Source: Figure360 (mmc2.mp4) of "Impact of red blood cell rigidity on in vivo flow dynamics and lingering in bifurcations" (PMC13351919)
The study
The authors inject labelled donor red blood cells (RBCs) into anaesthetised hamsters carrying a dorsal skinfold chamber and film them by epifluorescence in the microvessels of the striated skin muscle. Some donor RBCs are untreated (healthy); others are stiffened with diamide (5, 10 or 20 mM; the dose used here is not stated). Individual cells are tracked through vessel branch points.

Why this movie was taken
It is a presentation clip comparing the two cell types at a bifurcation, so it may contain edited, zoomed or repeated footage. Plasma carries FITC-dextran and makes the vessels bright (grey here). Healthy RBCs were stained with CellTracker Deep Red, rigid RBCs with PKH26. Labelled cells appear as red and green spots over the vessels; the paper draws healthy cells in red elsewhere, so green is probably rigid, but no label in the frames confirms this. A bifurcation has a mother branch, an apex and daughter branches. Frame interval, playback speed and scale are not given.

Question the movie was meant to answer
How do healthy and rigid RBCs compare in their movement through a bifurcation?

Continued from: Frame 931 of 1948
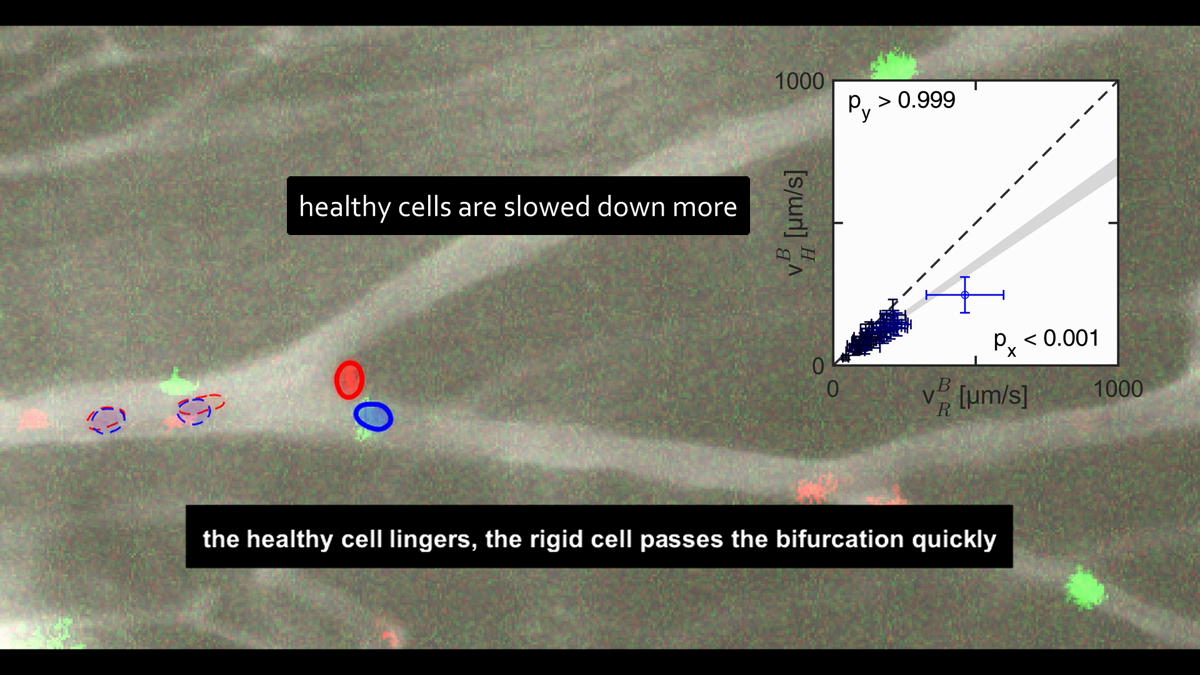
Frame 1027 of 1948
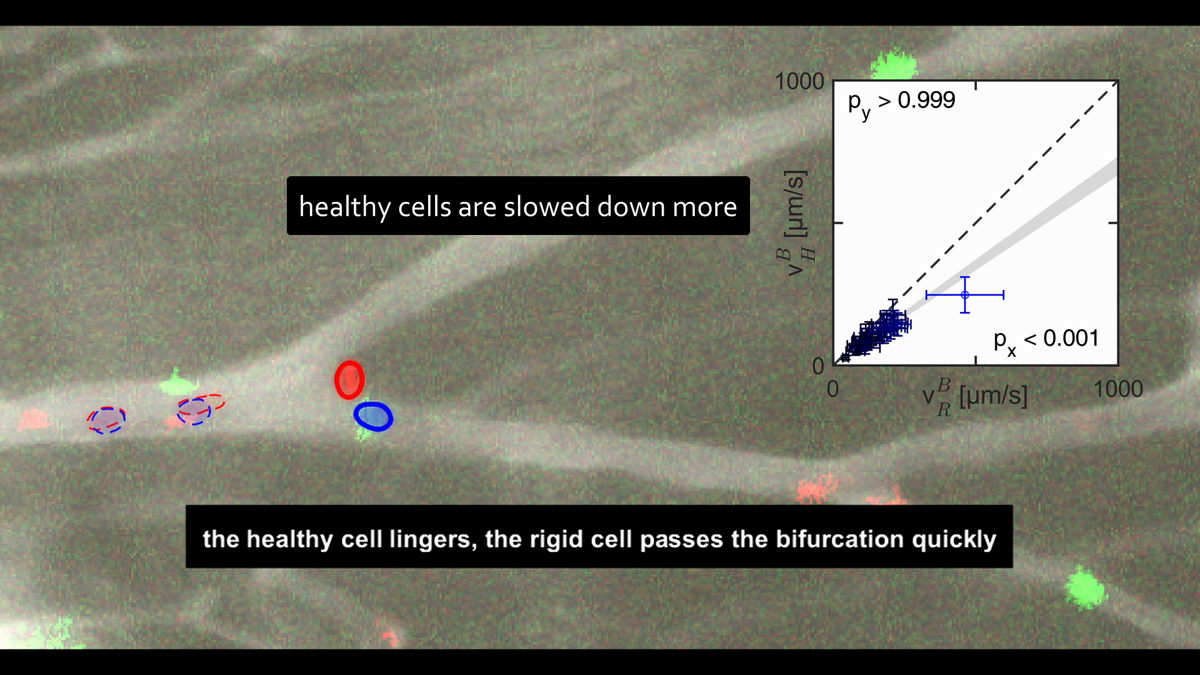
The system did not visibly change: both tracked cells, every other labelled cell and the plasma outline hold exactly the same positions, so playback is still paused. Cells in the fast outer arm are as still as the healthy cell at the apex, so this stillness is neither lingering nor stopped flow, and it adds nothing to residence time.

The held view does show which cells arrive next. A rigid follower hugs the mother branch's outer-arm wall and a healthy one lies toward the opposite wall, both away from the dividing streamline. If lateral position decides who meets the apex, the rigid follower should enter the outer arm and the healthy one the inner arm, neither lingering much. A healthy cell that slowed anyway would point to something beyond its starting streamline, such as deformability or crowding behind the cell already at the apex.

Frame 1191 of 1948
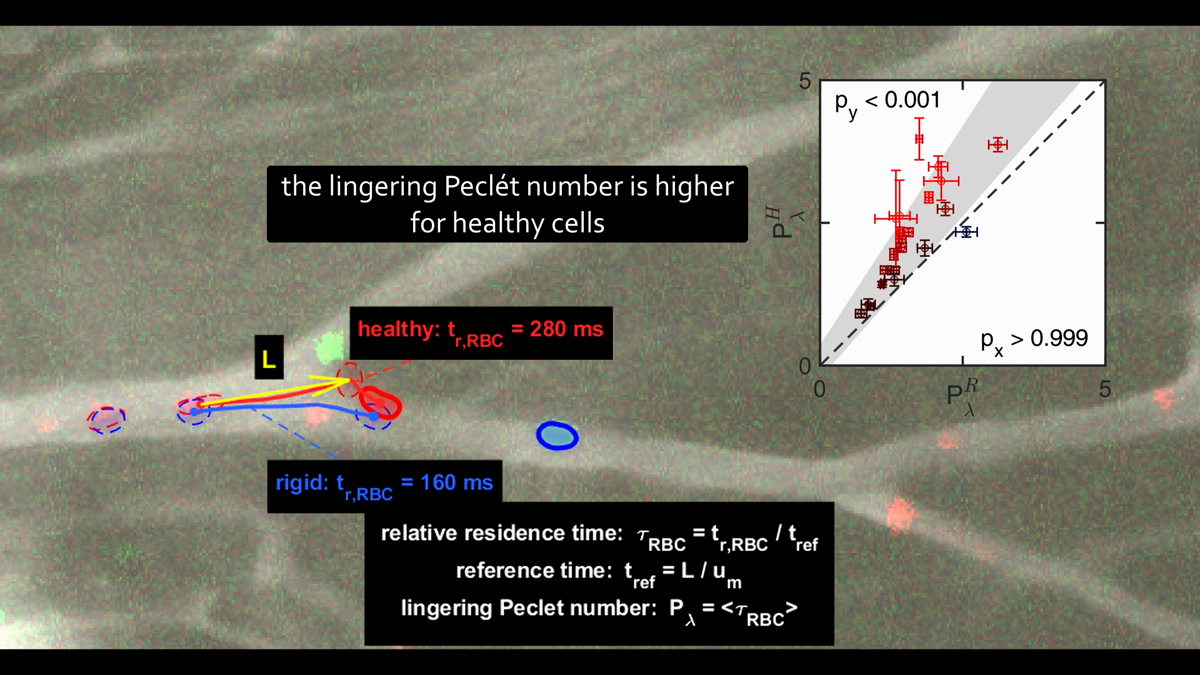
The healthy cell is now peeling off the apex into the inner arm, still slowly, while the rigid cell is back in faster flow: it advances nearly five times as far. The healthy cell's outline has turned from lying across the stream to a long, uneven shape along the inner-arm wall, as expected if a soft membrane drapes over the apex and slides off, though blur could exaggerate this.

The residence times I lacked are now given: 280 ms healthy, 160 ms rigid. They match 14 and 8 steps of the slowed replay, so each step is 20 ms. For about 120 ms the healthy cell moved less than its own length at the apex, and this near-stall accounts for most of the difference. Pooled lingering Péclet numbers lie above equality in all but about one case. Because each time is scaled by L/u_m, faster or slower vessels alone should not explain this. Many rigid values also exceed 1, so stiffness probably shortens lingering rather than abolishing it.

The rigid follower has entered the outer arm, as predicted, and the probable healthy follower draws level with the apex along the opposite wall without stalling. Starting streamline therefore still matters alongside deformability. Playback then pauses again.

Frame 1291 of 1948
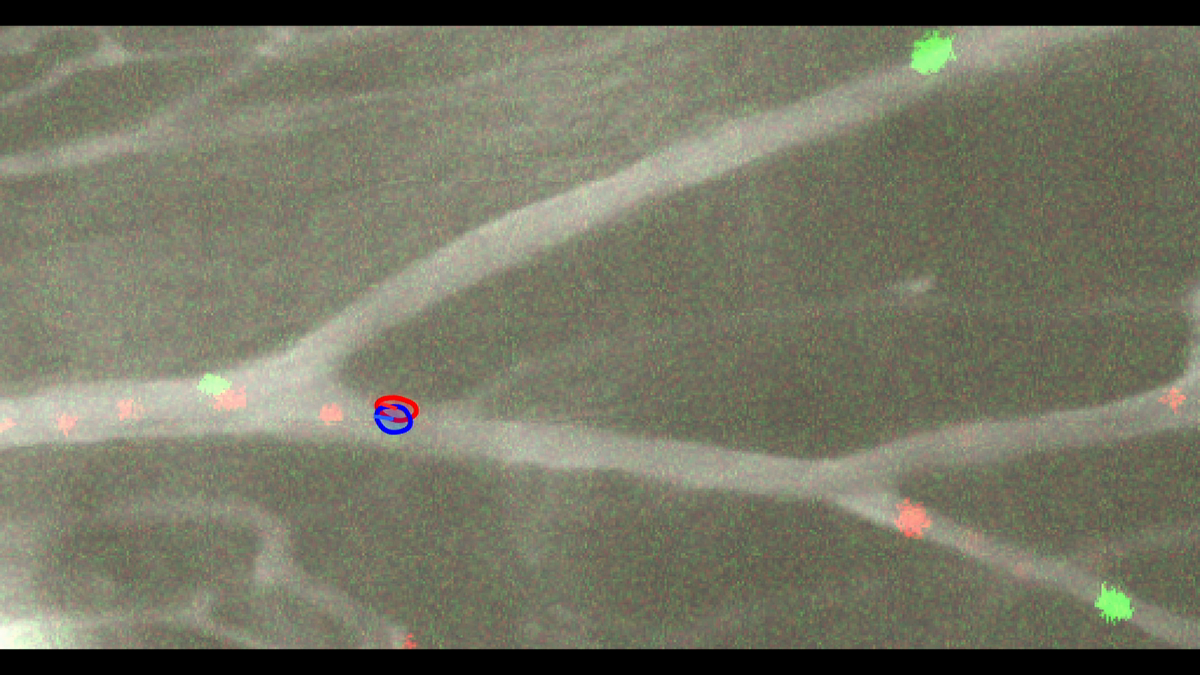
The two tracked cells now lie side by side just inside the inner arm, but the healthy cell has not caught up. After the pause, each population is replayed from its own clock: the healthy cells carry on from where they were, while the rigid cells, including the follower, return to where they were 120 ms earlier. That is exactly the difference in residence time, so the replay lines up the same pair at the daughter's entrance. A healthy and a rigid cell seen together here were not there at the same moment, so only their speeds can be compared.

The healthy cell skims the apex-side wall and is drawn out along the flow, while the rigid one is rounder and nearer midstream. That fits a soft cell that has just slid off the apex into slow near-wall flow. If the stall was purely local, both should soon move at similar speeds, with the healthy cell perhaps starting slower. In a microchannel fork, normal cells drift away from the wall of the daughter branch faster than hardened ones [PMC5712576], which would help it recover.

This single view gives no speeds.

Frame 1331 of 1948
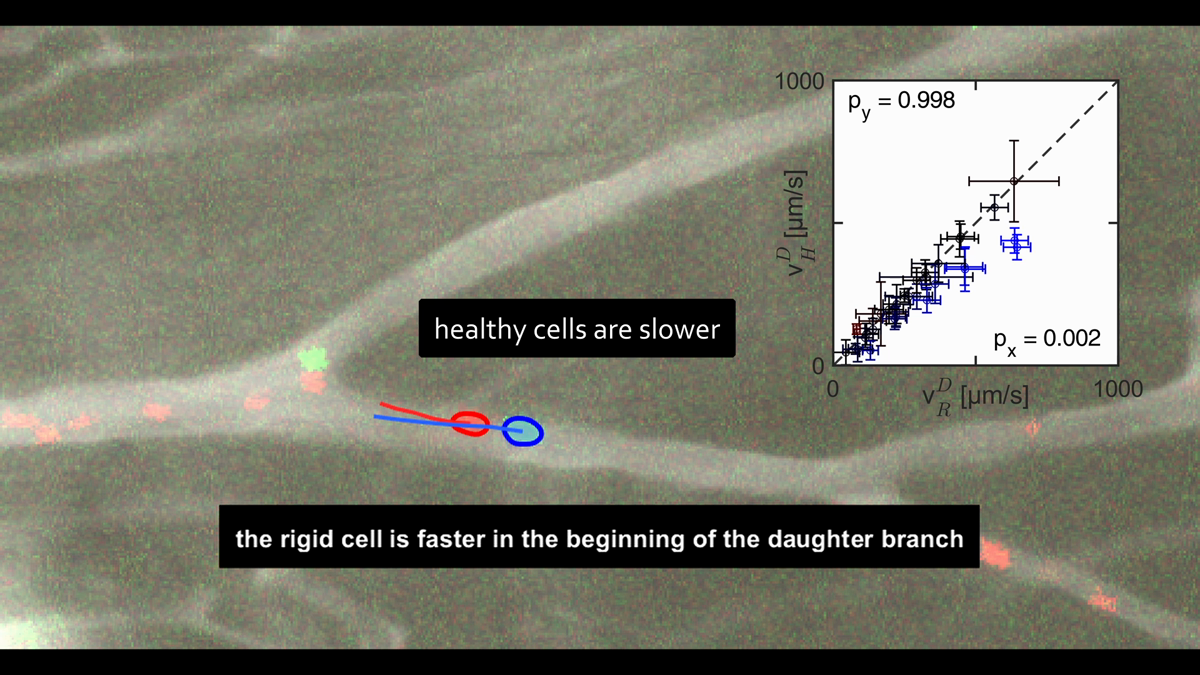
The healthy cell is still slower after leaving the apex: from a shared start inside the inner arm, it covers less than 60% of the rigid cell's distance. Its slowing is therefore not confined to the bifurcation, as a purely local stall would be. The trails show it starting nearer the apex-side wall and converging on the rigid cell's midstream path, as inward drift of a soft cell would predict. Yet its pace stays level throughout, so no recovery is visible. It has probably not fully regained faster flow, though its slower start may not reflect deformability alone.

Behind them, a rigid and a healthy follower appear side by side at the fork, but this is not a meeting, because the healthy cells are shown 120 ms later than the rigid ones. The rigid follower turns into the outer arm's mouth. The healthy one is slowing as it closes on the apex, where it may linger next.

The pooled daughter speeds agree (0.002, 0.998), but many pairs lie near equality, so the carry-over looks weaker than the slowing at the apex. Playback then pauses.

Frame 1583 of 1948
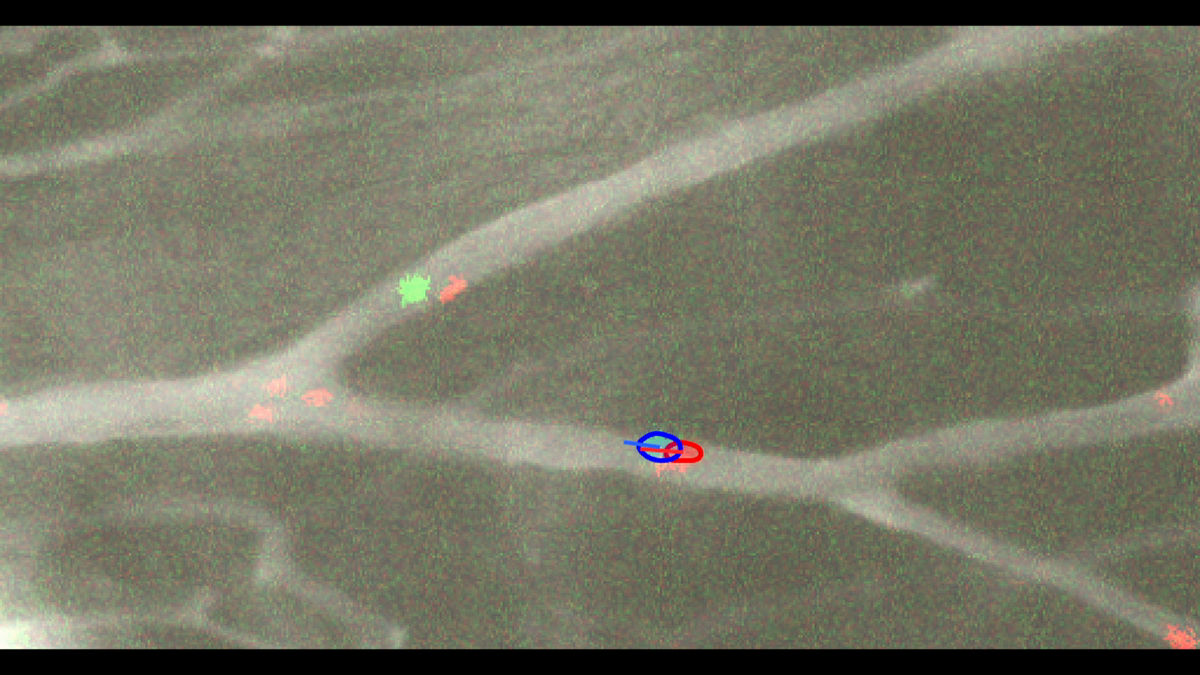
The healthy cell probably lags in the daughter branch because slow near-wall flow holds it after it leaves the apex. During the pause, the caption places it closer to the wall, and its trail starts there before converging on the rigid cell's path. The new distributions fit that: scaled healthy speeds peak near 0.8 and rigid ones near 1.2. The healthy range is broad and its fast tail overlaps the rigid peak, so only some healthy cells seem held back, probably those that met the apex or left it near the wall.

The view then cuts farther down the inner arm, where the pair is realigned again and both cells lie near midstream. The healthy cells are now shown about 220 ms later than the rigid ones, against 120 ms at the daughter's entrance. The healthy cell's slim lead is thus set by the alignment. It really lost roughly another 80-100 ms along the arm, nearly as much as at the apex.

The two followers look close together in the outer arm only because of this offset; the rigid one came through well before. The cut skips the healthy follower's passage of the apex, so this view cannot say whether it lingered.

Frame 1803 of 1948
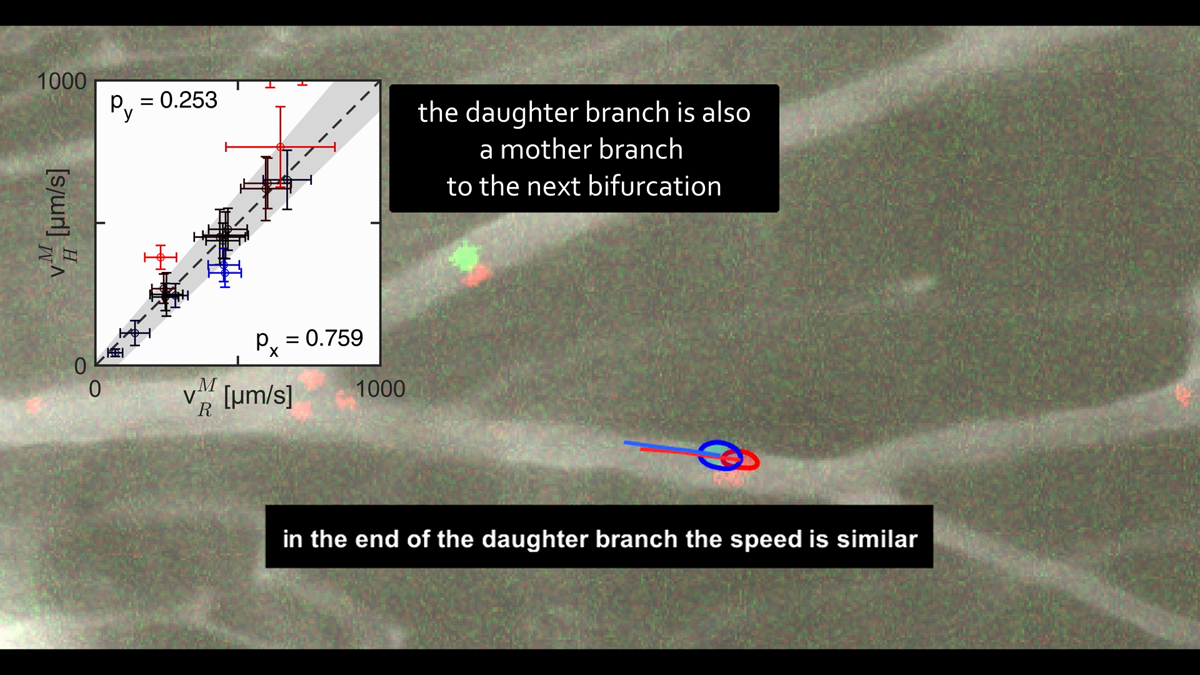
The tracked healthy cell has largely recovered its speed by the end of the inner arm. In the short advance before playback pauses, it covers about nine-tenths of the rigid cell's distance, against less than 60% just past the apex. Both run near midstream, so inward drift of the soft cell probably carried it back into faster flow. An unoutlined healthy cell close to it keeps pace.

In the outer arm, the healthy follower hugs the apex-side wall and covers less than half the rigid follower's distance over the same time. They are displayed close together only because the two populations are still shown about 220 ms apart, so the rigid cell is not overtaking it. The healthy follower is probably held back by the same near-wall flow that slowed the tracked cell.

The pooled plot repeats the mother-branch speeds (0.253, 0.759), because this daughter feeds the next fork. It is not independent evidence, but it fits a lag that fades between bifurcations and can restart at each apex.

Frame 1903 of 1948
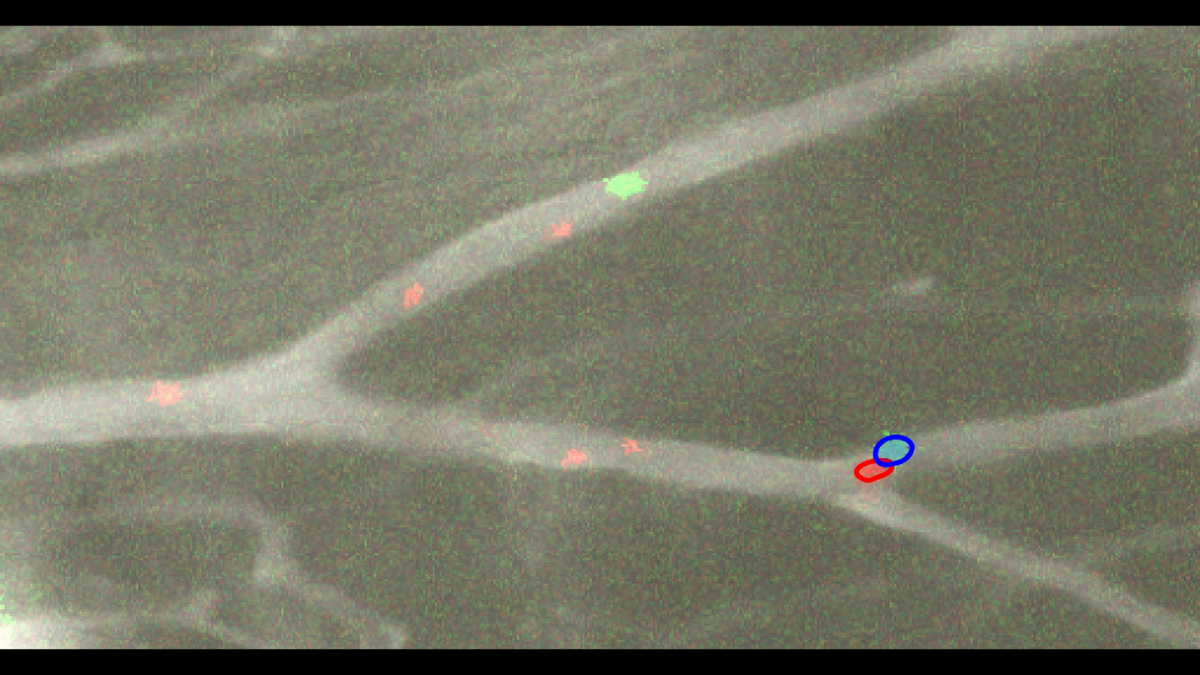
At the second fork, the cycle may be restarting: the healthy cell, which had recovered its speed, slows again relative to the rigid one as it nears the apex. Since the pause it covers about three-quarters of the rigid cell's distance, each over the same time. The rigid cell is entering the upper daughter along the wall opposite the apex, while the healthy cell lies on the apex side with an oval outline, probably in slower flow near the dividing streamline. It has not stalled, so this could be only the start of lingering or simply a slower streamline.

Before this advance, pooled speeds for the end of the daughter branch nearly coincide, with both peaks near 1 instead of 0.8 and 1.2. The caption credits lateral migration, which fits, although speeds alone do not show position. A slow healthy tail and a fast rigid shoulder suggest some cells had not fully recovered.

In the outer arm, the healthy follower covers only about half the rigid one's distance and still hugs the wall on the apex side, so its recovery is slower.

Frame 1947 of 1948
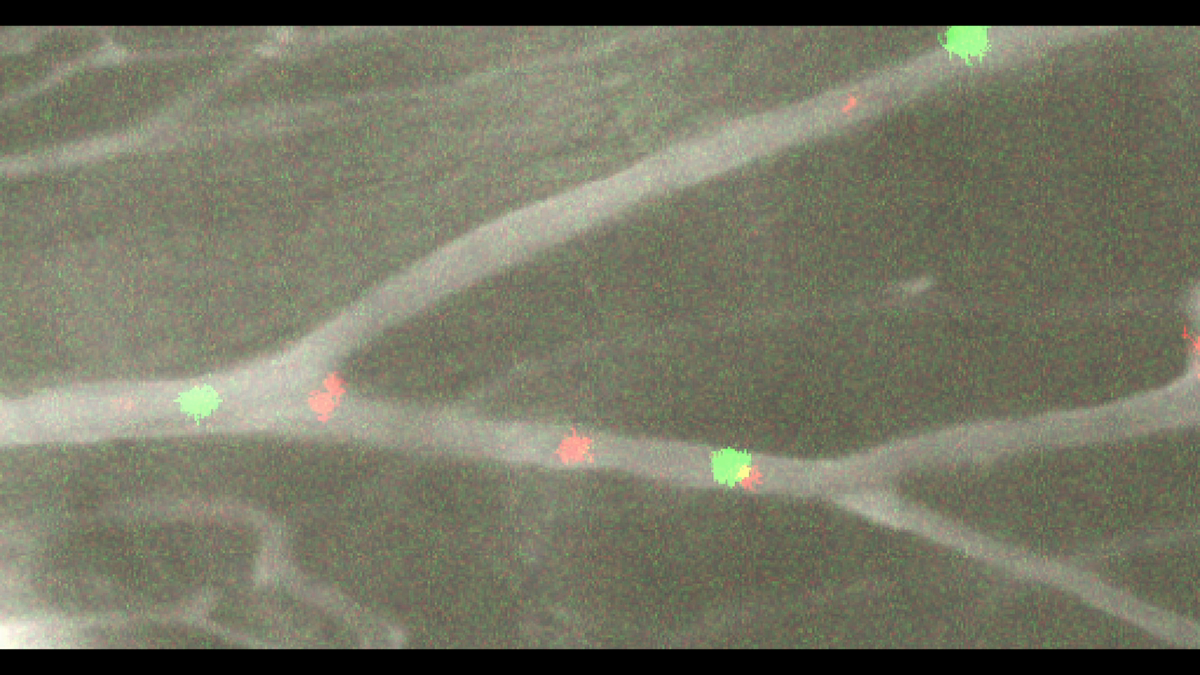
The tracked healthy cell passes the second apex without stalling, but the lag after it returns. Both cells take the upper daughter; the healthy one covers about 70% of the rigid cell's next advance and then only about half, so a clear gap opens. That fits an apex-side streamline leading into slow flow, as after the first fork, but tracking ends before any recovery can be judged.

Flow then brings new cells through. Three rigid cells pass the first fork, two into the outer arm and one into the inner; each slows to roughly 55-75% of its approach pace and then recovers. Two healthy cells crowd against the apex at the end: the leader's advance drops by more than half and the follower's by about a third, so they bunch. They may be starting to linger. In the outer arm, a healthy cell covers only about 60% of a rigid cell's distance. A healthy and a rigid spot overlap farther along the inner arm, but the populations are still shown about 220 ms apart, so they are not travelling together.

Overall, both cell types share vessels and routes. Healthy cells mainly lose time at and just beyond an apex, probably by draping there and leaving near the wall, then recover by drifting inward. Starting streamline also matters, and stiffening reduces lingering rather than abolishing it.

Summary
The feeding trunk divides flow at successive forks, and plasma carries healthy and diamide-stiffened red cells through shared branches (frames 271-359). Playback pauses, rewinds and repeats one passage, so frame numbers mark order rather than elapsed time; the stated residence times imply 20 ms per replay step. In the mother branch the tracked pair moves almost together (623-815). At the first apex (931) the healthy cell slows to about a tenth of its approach pace while the rigid one passes into the inner arm. The healthy cell then peels away along the wall, with residence times of 280 ms against 160 ms (1191). Early in the daughter branch it covers under 60% of the rigid cell's distance (1331), but about nine-tenths farther on (1803). Past the second fork it lags again without having stalled (1903-1947). From 1291 onward the two populations are shown from different times, 120 and later about 220 ms apart, so healthy and rigid neighbours there are not simultaneous and only speeds compare.

A soft membrane probably drapes over the apex, where flow is slowest, and leaves in slow near-wall flow. Inward drift then probably restores speed; in a microchannel fork normal cells drift inward faster than hardened ones [PMC5712576]. Starting streamline also decides which cells meet the apex.

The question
Both cell types share vessels and routes, and their mother-branch speeds show no detected difference (719). At the bifurcation healthy cells are slower, at roughly 70% of rigid speed in the pooled plot (931), and linger longer (1191). The lag carries into the early daughter branch (1331, 1583) and fades farther on (1803, 1903). Rigid cells also slow at forks (271, 551, 1947), so stiffening reduces lingering but does not abolish it.

The movie answers the descriptive question clearly, but largely through its pooled plots: the footage follows essentially one chosen pair. It answers the mechanism only partly, because the pair's lateral positions also differed and membrane shape is poorly resolved.

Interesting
1. The tracked healthy cell loses about 120 ms at the first apex and roughly another 80-100 ms along the daughter branch (1191-1583). Leaving near the wall may cost nearly as much as lingering itself. Moderate confidence in the times, low in generality, because it is one pair. Test: split the delay of many cells into apex and daughter parts, and measure each against wall distance.

2. At the first fork a healthy and a rigid follower both slow by about half, but only the rigid one regains speed in the outer arm; the healthy one turns upright on the apex and then stays slow along its wall (551, 1803). What differs may be the exit rather than the slowing. Moderate confidence in the lag, low in the cause. Test: pair healthy and rigid cells matched for upstream lateral position.

3. In a narrow side capillary a rigid leader barely advances while a healthy follower closes in (355), the reverse of the wide forks. Stiffness may cost more where cells must squeeze. Low confidence: it is one pair, and local flow may differ. Test: compare speeds across vessel diameters and diamide doses.

